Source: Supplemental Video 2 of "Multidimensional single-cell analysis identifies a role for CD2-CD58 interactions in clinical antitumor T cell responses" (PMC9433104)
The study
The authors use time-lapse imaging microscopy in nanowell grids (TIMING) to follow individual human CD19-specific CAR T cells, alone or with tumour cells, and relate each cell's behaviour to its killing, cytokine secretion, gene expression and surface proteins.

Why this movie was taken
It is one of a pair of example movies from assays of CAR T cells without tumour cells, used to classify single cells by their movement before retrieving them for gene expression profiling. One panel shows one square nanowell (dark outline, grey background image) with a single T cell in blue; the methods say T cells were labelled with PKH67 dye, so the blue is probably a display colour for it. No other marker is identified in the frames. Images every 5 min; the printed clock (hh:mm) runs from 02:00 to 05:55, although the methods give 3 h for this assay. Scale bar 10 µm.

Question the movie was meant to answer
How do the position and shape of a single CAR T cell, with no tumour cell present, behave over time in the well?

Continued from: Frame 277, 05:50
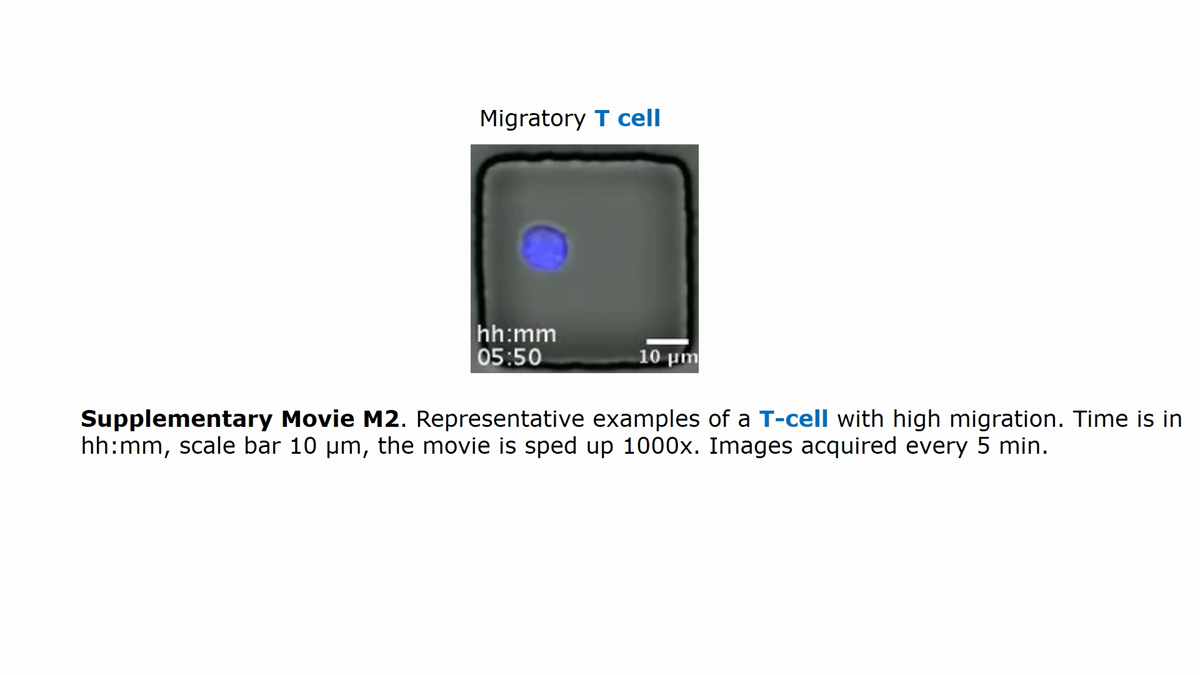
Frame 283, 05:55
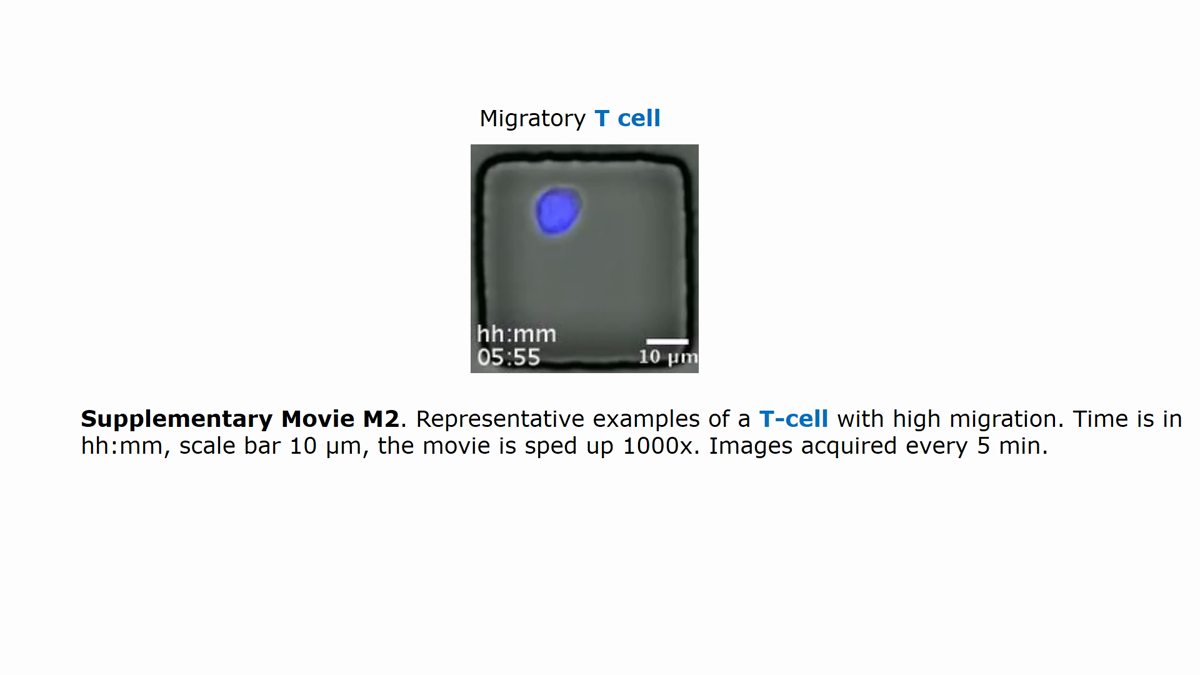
The T cell keeps travelling while still compact, with no clear sign yet of repolarising. Its body moves another 9 µm or so, about 1.9 µm/min at minimum, ending about 6 µm short of the wall ahead. It led with the flank where label had been thinnest at 05:50, which favours active movement a little over passive displacement: a small actin-rich edge or bleb may have sat there. It remains about 11 µm wide and scarcely more elongated than in the previous images, and the slightly dim margin now visible is no wider than those seen earlier, so it cannot be called a new front. Crawling between images or local flow remains possible.

Over the whole movie, this unstimulated CAR T cell alternates long stretches of polarised crawling with brief roundings, turning often and repeatedly revisiting walls and corners. Since no tumour cell is present, the motility is probably largely intrinsic, shaped by confinement; rounding does not reliably mean that the cell has stopped moving.

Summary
A single human CAR T cell, with no tumour cell to engage, moves by its own polarity cycle. Actin growth probably extends a dim, forking front while myosin II draws in a rear carrying concentrated label, presumably PKH67. The cell starts rounded and shifts back and forth (02:00–02:15), then polarises by 02:20 and crawls. It rounds up at 02:55–03:00, repolarises by 03:05 and crosses the well in steps of 12–13 µm per image by 03:15. A long polarised phase follows, with repeated turns at walls and corners. It includes a corner stall (04:10–04:20), when the cell stretches to about 25 µm, and another long stride by 04:50. The cell becomes compact at 04:55, then rebuilds a front facing back the way it came and strides about 13 µm by 05:05. It crawls until 05:35, rounds up by 05:40, and still shifts about 9 µm per image by 05:50 and 05:55. The molecular roles are inferred, as neither actin nor myosin was labelled.

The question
The movie answers this clearly for one cell. Its position changes by a median of about 6 µm per 5 min, and by 9 µm or more in 11 of 47 intervals, with frequent turns. The largest strides (02:30, 03:15, 05:05) are about 13 µm, at least 2.6 µm/min. The summed path is roughly 290 µm, yet the cell ends within about 2 µm of its starting point (02:00 and 05:55), so path length, not net displacement, describes its motility. Shape alternates between spheres 10–12 µm wide (02:00, 02:55, 05:45) and polarised forms 15–28 µm long (03:15, 04:20, 05:05, 05:30). Elongation usually accompanies travel, but imperfectly: the cell stalls while stretched (04:15) and shifts while round (05:50). The companion low-migration cell, by contrast, sits in a well corner for almost 6 h and never moves more than about 1 µm per image. The movie shows neither how typical this cell is nor any link to gene expression.

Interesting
1. The labelled rear swings widely while the front is nearly stalled (about 16 µm by 04:10). It may be a loosely attached uropod that bends actively. At 10 µm or longer it exceeds the 3–5 µm usual for a T cell uropod (PMC2276041), so it probably includes the narrow zone behind the nucleus. I am moderately sure it contains the uropod, but not of the cause of the swing. Imaging every few seconds with myosin and uropod (CD44 or ezrin) reporters, with and without a ROCK inhibitor, would test this.

2. The front often forks, and one branch usually survives. Forking also occurs with no visible wall contact (05:25), so branch competition may be an intrinsic steering mechanism that walls only bias. In neutrophil-like cells, obstacle-split fronts are resolved by a late, random choice (PMC10150694). I am fairly confident of the pattern, less so of the mechanism. Tracking branches with an actin reporter in wells of different sizes, and with Arp2/3 inhibited, would test it.

3. The rounded cell shifts about 9 µm per image at 05:50 and 05:55. This could be bleb-like or weakly adhesive migration, unseen crawling between images, or passive displacement. A dim edge on the flank that then leads (05:50), and a round tumour cell in another of the study's videos that moves less than 2 µm per image before contact, lean toward active movement, but my confidence is low because attachment may differ. Faster imaging with inert beads or fixed cells in neighbouring wells would separate these.

